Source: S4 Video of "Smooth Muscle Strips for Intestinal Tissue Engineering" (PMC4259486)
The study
The authors strip the smooth muscle layers (circular and longitudinal together) from the intestine of 3–5-day-old Lewis rat pups, culture them either as minced intact muscle strips or as enzymatically dissociated smooth muscle cells, and compare marker expression, contraction and calcium activity.

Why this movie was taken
It is part of the drug-response tests. Minced muscle strips (pieces under 500 µm, with cells growing out onto the collagen-coated plate) were cultured for 14 days and loaded with the calcium indicator Fluo-4 Direct. The cholinergic agonist carbachol (250 µl of 3 µM, added to 500 µl) was added; no atropine. Single panel, 100x magnification. Grey values are not raw fluorescence: the first image is subtracted from each frame, so black is an increase in indicator intensity, white a decrease, mid-grey no change; tissue movement can also produce black or white. Only every 4th recorded frame was kept for analysis; frame interval and moment of addition are not stated. No clock, labels or scale bar in the frames.

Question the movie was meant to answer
Does adding carbachol change the calcium signal or the shape of the cultured muscle strips and surrounding cells, and if so where and when?

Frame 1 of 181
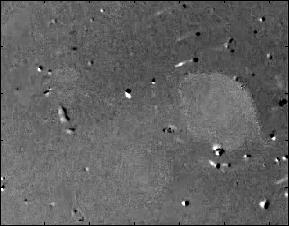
The culture holds minced pieces of neonatal rat intestinal muscle, with cells grown out around them over 14 days. In intact gut muscle, interstitial cells of Cajal pace electrical slow waves, which open L-type calcium channels in coupled smooth muscle cells; calcium then binds calmodulin, activates myosin light-chain kinase and drives shortening. Enteric neurons adjust this by releasing acetylcholine. Strips can retain these partner cells, though a calcium signal alone cannot show which survive here. Carbachol mimics acetylcholine and resists cholinesterase: M3 receptors act through Gq and IP3 to release stored calcium, while M2 receptors lower cAMP and favour depolarisation. The test is whether that machinery still works, raising Fluo-4 signal and shortening the tissue.

For now, no cell or muscle piece stands out as active. The whole field reads above its reference, cell-free ground included, so this is probably a change in lighting or in dye in the bath rather than calcium. One broad, rounded mass, probably a muscle strip, shares that offset least; it reads slightly above reference too, so its calcium has not visibly fallen. The slender streaks of loss are probably not cells losing calcium: several end at a compact body, as a loose particle would look if it was smeared by motion when the reference image was taken. The bath may therefore already be moving, as it would during drug addition, but nothing yet shows a carbachol response.

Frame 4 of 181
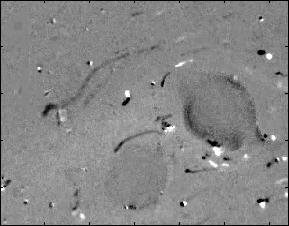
Calcium has probably risen in the muscle strip, the first activity to appear in a piece. After two frames at reference, the strip's signal strengthens along its left and lower rim and, more weakly, its upper right rim, where cells may take up more dye or meet drug sooner; the centre and a second rounded piece barely change.

The fluid over the culture is moving at the same moment. Loose bodies across the field leave their reference places, and several are drawn into long, curved, comet-like streaks, each with its dense end toward the left. These are probably particles swept by a current rather than muscle cells, interstitial cells or nerve fibres raising calcium. Such a current is what pipetting carbachol into the dish would cause; in the study's atropine recording, loose bodies are swept in the same way while the whole field changes brightness. Addition therefore probably falls at or just before these first frames, though nothing in the image marks it.

The bodies shifted beside the strip are explained by the same current, so they are not evidence that it shortens. Carbachol acting on muscarinic receptors fits the rim signal, but at this strength a spontaneous pacemaker-driven rise is still possible.

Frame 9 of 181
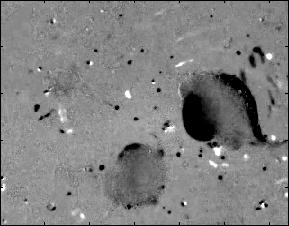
The larger strip now has a strong, sustained rise in Fluo-4 signal, so its muscle is probably holding calcium high rather than flickering. The rise stays modest at first, then surges along two opposite flanks and spreads inward, while the centre rises much less. The outline hardly moves, which favours calcium over displacement, though a thin loss at the upper-left edge hints at slight retraction, and thickening of contracting muscle could add signal. Flank-first activation suggests that superficial bundles meet drug or take up dye sooner, or that active cells recruit coupled neighbours.

The second piece follows later, with a new rise at its upper edge, so the two probably activate separately. Slender cells on the outer side of the larger strip also brighten. Carbachol fits this better than one brief pacemaker wave, because the flanks go on rising instead of falling back; in the study's untreated strip, spontaneous rises are far weaker and fade within several frames. The order also fits fluid that has just swept across the dish, reaching the larger strip's side first.

The scattered round spots are probably drifting debris.

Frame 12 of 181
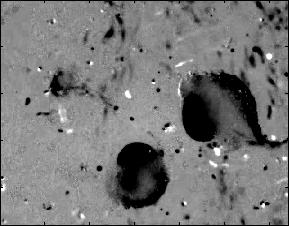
The calcium response has spread from the larger strip to much of the culture. The second piece activates strongly, first as a cap at its upper edge, then along its opposite rim and through its left interior, while a patch right of centre lags. A third, smaller, ring-shaped body brightens along one side, together with a branching strand. It resembles the small ring with fine strands that the authors call a "ganglion" in their untreated recording, so it may be a cluster of enteric neurons and glia, or a pacemaker cluster, rather than a muscle strip; no marker settles this. Slender outgrowth cells then rise almost together in several separate areas. The apparent pause midway is probably a repeated frame, since drifting debris stops too.

Such near-simultaneous activation of separated cells favours carbachol in the bath over a wave passed only through gap junctions. Staggered starts probably reflect drug arrival and differing times for IP3-driven store release to ignite; coupling could spread it within each piece.

The larger strip stays high. The lengthening loss along its upper-left edge suggests slight retraction, but the second piece's outline barely moves, so its calcium rise is not yet visible shortening.

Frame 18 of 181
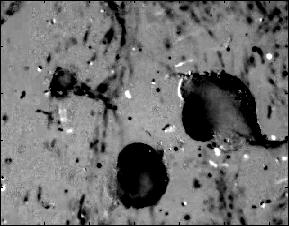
The calcium response is now recruiting much of the outgrowth. Slender cells above, below and between the pieces switch on, with those toward the far left among the last and still sparse. Because the larger strip fired first and the left side lags, carbachol may be spreading across the dish from that side, though differing receptor levels could also stagger the onsets. Beside the smallest piece, the branching strand thickens into separate bright bodies, favouring a chain of cells over a single nerve fibre. Thin cells below it follow stepwise, so coupling or a diffusing messenger could also be relaying the signal.

The second piece fills inward until only a small lower core lags. Most early responders stay high, which suggests that calcium entry through voltage-gated or store-operated channels is sustaining the IP3-driven release, as cholinesterase-resistant carbachol would allow. The larger strip's upper-left loss widens into a crescent, strengthening the case for local contraction, yet the second piece still barely changes outline.

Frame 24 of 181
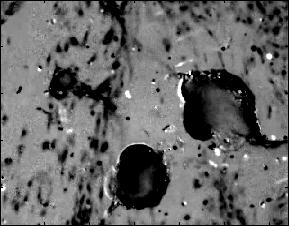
The second piece now starts to move, well after its calcium rise, so raised calcium may be becoming force. A thin band of signal loss opens along its upper edge, and a broader crescent, faint at first, sharpens beside its lower left flank, as expected if tissue has pulled away from its starting position. Its lower edge moves outward by nearly as much as its upper edge moves in, however, so the piece is so far mostly displaced rather than visibly smaller. The crescent lies slightly outside the dense body, so the piece may be dragging in a skirt of attached outgrowth. Myosin phosphorylation and tension building against collagen adhesions could account for the lag.

The larger strip changes shape in a different direction: its left flank edges inward and the upper-left loss lengthens, while its top edge pushes outward. Two pieces moving in different directions are hard to explain by a shift of the whole field, and favour local force in the pieces or in the outgrowth attached to them.

Calcium also reaches the lagging left outgrowth: paired cells brighten first, then neighbours and the column beside the second piece fill in one by one. This scattered recruitment favours bath carbachol with differing cell sensitivities over a single wave, though local coupling may contribute. A faint round patch there shifts and blurs, so it is probably out-of-focus debris.

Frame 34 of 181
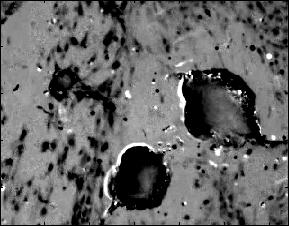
The second piece now moves steadily away from its upper-left attachment: its thin line of signal loss thickens until it joins the flank crescent as one continuous border, with no visible return. Its lower and right edges advance at the same time, so most of this is the whole piece being carried; its outlined area falls by only about two per cent, too little to call clear shortening. The larger strip draws in along its left flank and lower left margin while its top keeps bulging outward, so it is narrowing and shifting rather than shrinking on all sides. The two pieces move differently, one up and one down, so the pull is local. Slow tonic force within the pieces would do this, but so would tension from the outgrowth they are anchored in.

In the left outgrowth, more single cells switch on, while several cells around the larger strip dim and the strand beside the smallest body thins and breaks up. Calcium is probably being cleared there by SERCA and membrane pumps as stores empty or receptors desensitise; bleaching fits poorly while neighbours brighten, though cell movement may contribute. My claim that most early responders stay high therefore holds better for the large pieces than for outgrowth cells.

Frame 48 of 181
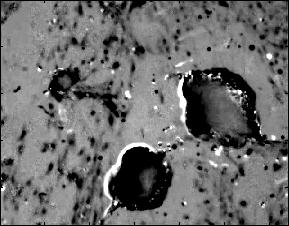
The outgrowth is now past its calcium peak, while the muscle pieces still hold their response. In the left outgrowth and the column beside the second piece, cells fade gradually and patchily rather than together, so each is probably clearing calcium on its own schedule as stores empty or muscarinic receptors desensitise. A few cells still brighten, notably one above the strand and one at its far end, which argues against bleaching or drug washout as the whole cause. The late recruits I described on the left were therefore mostly transient.

The second piece keeps moving from its upper-left side as its border of signal loss widens slightly, and its right edge creeps outward by about as much, so its outlined area does not change: this is displacement, with little sign of added shortening. The larger strip's retraction extends down its left flank. The smallest body now gains a thin line of loss along its top while its rim thins, suggesting slight movement, falling calcium, or both. Both larger pieces are saturated in this display over most of their area, so a modest calcium decline could be hidden there; the part of the second piece that is not saturated shows none. Neither piece moves back, so whatever pulls them has not visibly relaxed.

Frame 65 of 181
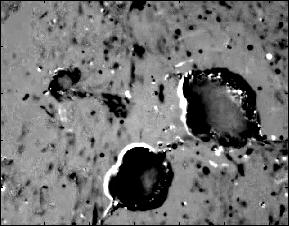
Calcium clearance now dominates the outgrowth. The left-hand cells and the column beside the second piece fade steadily, many almost back to reference, as expected if SERCA and plasma-membrane pumps outpace a waning IP3 signal. Carbachol still seems to be acting, or its machinery is still usable, because a few cells rise against this trend. A spindle cell between the smallest body and the larger strip switches on early in the interval and stays high, and another strengthens throughout it at the lower left of the second piece. These could be slow responders or cells firing again from refilled stores.

The strand loses signal along its middle while its far end remains a bright, net-like cluster that is still strengthening, so its cells probably regulate calcium separately. The smallest body's rim thins a little.

Both larger pieces have nearly stopped moving: their borders of loss barely widen, though the second piece's right edge still creeps out a little. The unsaturated core of the second piece gains signal slightly, so its calcium is probably not yet falling. The held position could reflect sustained calcium, calcium sensitisation or slowly cycling "latch" cross-bridges; with area almost unchanged in the second piece, tension from attached outgrowth would look the same.

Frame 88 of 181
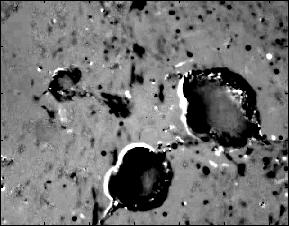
Most outgrowth on the left continues toward its reference calcium level, but a minority of cells switch on or strengthen against that decline. The spindle cell at the second piece's lower left grows stronger and longer; the tether of loss beside it does not change meanwhile, so this is more likely the cell's own calcium than a shifted tether. The net-like cluster at the strand's far end fills in, an elongated cell appears at the second piece's upper left flank, and another brightens beside the long cell above the strand. Their scattered, staggered onsets suggest individual cells drawing on refilled stores or opening calcium entry under lasting muscarinic drive, rather than one coupled wave. They also argue that carbachol has not simply been lost.

A compact body slides steadily past the smallest body and over a slender cell, so it is probably debris or a loose cell, not a travelling calcium signal. A small spot with a thin process touching the smallest body's rim was faint beforehand and gains most of its signal as that body reaches it, so its rise may not be calcium.

Both larger pieces stay displaced: their borders of loss hold, and the second piece's right edge no longer creeps outward. Nothing moves back, so no relaxation is visible.

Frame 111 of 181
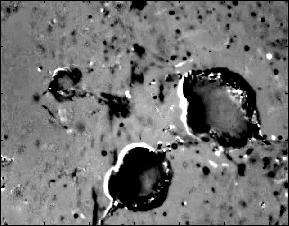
The muscle pieces now hold their position while calcium probably begins to ease inside both. The second piece's weakly responding core, which had held or gained signal until now, fades clearly; the larger strip's core broadens toward the upper left and its strong inner band thins slightly. The borders of loss stay put. If this is clearance rather than bleaching or a focus change, the displaced shape outlasts peak calcium. Mouse ileum offers one mechanism: M3 receptors acting through Gq can sensitise the contractile proteins to calcium (PMC7831928), so tone need not fall with it.

Outgrowth cells mostly stay near reference on the left, but individual activity persists. The spindle cell at the second piece's lower left reaches about its strongest signal, and the cluster at the strand's far end keeps strengthening and begins to send a spur downward, so these late responders have not started to clear calcium. The spot beside the smallest body stays fixed in place with little change. The compact body slides off the slender cell below the smallest body and blurs, supporting drift; the cell left behind keeps its own thin signal, so its signal was not simply that passing body.

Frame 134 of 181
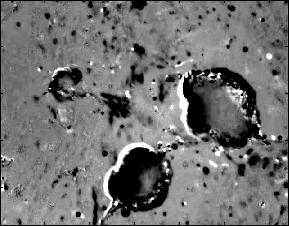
The muscle pieces hold their position while calcium keeps easing, probably along with some loss of dye. The second piece's weakly responding core fades further and its right rim becomes more broken; the larger strip's core drifts back toward reference and small losses spread inside its upper right rim. Neither border of loss narrows, so nothing yet shows relaxation. This modestly supports displacement outlasting peak calcium, but bleaching or small tissue shifts could also open the cores.

Among outgrowth cells, the late responders now begin to decline. The spot beside the smallest body shrinks and fades late in the interval, the spindle at the second piece's lower left and the cluster at the strand's far end pass their peak, and outgrowth beyond the larger strip's upper right clears further, consistent with clearance at each cell's own pace. One patch goes the other way: in the gap between the cluster and the larger strip, a diffuse area with a denser spot switches on and strengthens in place, so at least one cell there is probably a very late responder.

The short chain in the left outgrowth changes shape with gains and losses side by side, which favours movement over calcium. The brief signal left of the cluster is similar: its dense spot creeps across a fixed thin process, suggesting passing debris rather than a true transient.

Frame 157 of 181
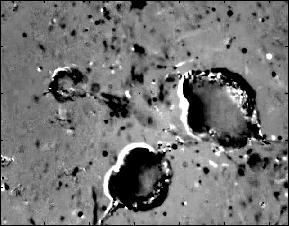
The muscle pieces stay where they are with no sign of relaxation: neither large piece's border of loss narrows, and the second piece's tether stays displaced. Signal in their interiors goes on falling. Both weakly responding cores lighten, and even the strongest band of the larger strip and the dark body of the second piece begin to come off saturation. Some of this may be bleaching, and the field beside the larger strip is slowly brightening too, but the second piece's core fades by more than its surroundings, so calcium there is probably easing. Lasting receptor drive by carbachol, which cholinesterase does not remove, with calcium sensitisation could hold force meanwhile; passive adhesion could hold the position as well.

In the outgrowth, clearance continues cell by cell. The net-like cluster keeps its main body but loses its lower spur, leaving compact spots that could be separate cell bodies or settled debris. Against this, the late spot between the cluster and the larger strip keeps strengthening in place, and weaker patches join it. The left-hand chain breaks up and rearranges, as moving material would.

Two round bodies travel together past the smallest body, one blurring over its edge; they are probably loose cells or debris carried by flow, not a calcium wave. The slender signal below that body abruptly changes orientation, so my earlier reading of it as a fixed cell with its own signal is doubtful; it may be a loosely attached process or fibre.

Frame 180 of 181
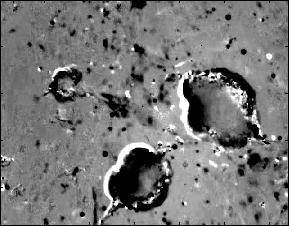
The muscle pieces end the recording still displaced: the loss borders along both larger pieces do not narrow, and the second piece's tether stays where it was. Their signal, by contrast, has fallen visibly. The larger strip's core is back at its reference level, losses have multiplied inside its upper right rim, and the second piece's core has lost most of its rise. Bleaching and a slow brightening of the field on that side account for some of this, so only part can be called calcium clearance. A position that neither returns nor cycles fits lasting muscarinic drive with calcium sensitisation better than pacemaker-driven rhythmic contraction, though passive holding is possible and no blocker is present to identify the receptor.

In the outgrowth, most remaining active cells keep clearing calcium slowly. The cells above the net-like cluster shrink, the cluster's upper part thins while its compact spots persist, and the outgrowth beyond the larger strip's upper right is almost back to reference. The smallest body's rim goes on receding, as it has for some time. The late spot between the cluster and the larger strip is the exception and is now at its strongest. Streaks of loss beside the larger strip's left flank probably mark thin processes shifting, not a calcium drop.

The two round bodies drift past the cluster and blur away, confirming transport by flow.

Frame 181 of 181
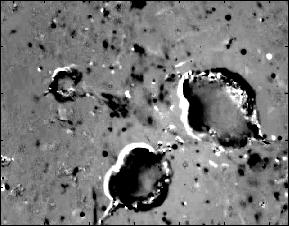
The muscle pieces and outgrowth do not visibly change in this last step: the loss borders, the second piece's displaced tether and the net-like cluster all hold. A round body sharpening beside the larger strip's upper-left edge is too brief a change to call a calcium rise.

Across the movie, calcium probably rose first in the larger strip, then in the other pieces and scattered outgrowth cells. Most outgrowth signals later faded, and the signal inside the larger pieces declined more slowly, while those pieces moved and stayed moved. This fits carbachol driving store release and then sustained tone. The current that swept loose bodies across the dish in the opening frames probably marks the addition, but without a marked time or a blocker in this dish, cause and receptor remain inferred.

The movement itself needs care. The second piece lost ground at its upper left and gained nearly as much at its lower right, so it was mainly carried along. The larger strip drew in on its left but bulged at its top. They moved differently while the outgrowth around them kept its place, so a shift of the whole field does not explain it; local pull, from the pieces or from attached outgrowth, does. Neither piece shows a clear, even shrinkage. Discarded frames could also hide fast rhythmic contractions.

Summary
In gut smooth muscle, acetylcholine acts on M3 receptors, Gq and IP3 to release stored calcium. Calcium-calmodulin then activates myosin light-chain kinase, and the muscle shortens. Carbachol mimics acetylcholine but resists cholinesterase, so its drive can last. No clock is given, so times are frame numbers.

In the opening frames the whole field changes brightness and a current sweeps loose bodies across the dish, which probably marks drug addition (frames 1–4). Calcium probably rises first in the larger strip (frames 4–9), then in the second piece and a small ring-shaped body that may be a ganglion (by frame 12). Outgrowth cells follow, with the far left recruited late (frames 12–34). From about frames 18–24, after their calcium rise, the larger pieces visibly move: the second is carried toward its lower right, while the larger strip draws in on its left and bulges at its top. Most of this is over by frame 65, and it does not reverse by frame 181.

Most outgrowth signals fade after about frame 34, cell by cell, as expected if calcium pumps outpace a waning IP3 signal. A few cells switch on late (frames 48–111), and one patch between the strand's cluster and the larger strip only after frame 111. The pieces' cores fade from about frame 88; the larger strip's core is back at reference by frame 180. No relaxation or rhythmic contraction is visible.

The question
Yes for calcium, only partly for shape. The rise spreads from the larger strip to the other pieces and outgrowth between frames 4 and 34; frame 18 shows it well. Its start just after the current favours carbachol as the cause. The companion recordings support this: with atropine, the piece shows only a faint, brief rise after a similar disturbance, and the untreated strip shows only weak, passing rises. These are single recordings of different cultures, so they support a muscarinic response without proving it. The pieces' edges clearly move by frame 48 and stay moved through frames 134 and 181. The second piece's outlined area is within about one per cent of its starting value at frame 65 although its position has shifted by about six per cent of its width, so displacement is clear and shortening is not. The two pieces move differently, so the whole field has not shifted. Outgrowth cells show no convincing contraction. Saturation and movement confound calcium amplitude in the pieces.

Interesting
1. Outgrowth signals are mostly transient, whereas the pieces fade much more slowly. Outgrowth cells may have dedifferentiated, with faster receptor desensitisation or less calcium entry. Confidence is moderate for the difference and low for the cause, since saturation and movement could prolong the pieces' signal. Unsaturated ratiometric imaging, nifedipine or calcium-free medium, and later myosin heavy-chain staining of the same cells would test this.

2. The untreated recording shows a ring-shaped "ganglion" pulsing about every 19–20 frames, but here neither the similar ring nor the pieces show such a rhythm after the rise. Carbachol may override pacing with steady drive, or this culture may never have been rhythmic; no baseline is shown. Confidence is low, since the frame rates may differ. A recording with a long baseline, then carbachol, and staining for Kit and neuronal markers would test this.

3. Displacement appears to lag the calcium rise, then persists while core signal falls. M3-driven calcium sensitisation, known in mouse ileum (PMC7831928), or latch bridges could hold force, but passive drag, tension from the outgrowth or bleaching could mimic this. Confidence is low. Force or substrate-strain measurement with calcium imaging, Rho-kinase inhibition, washout and a vehicle control would test it.

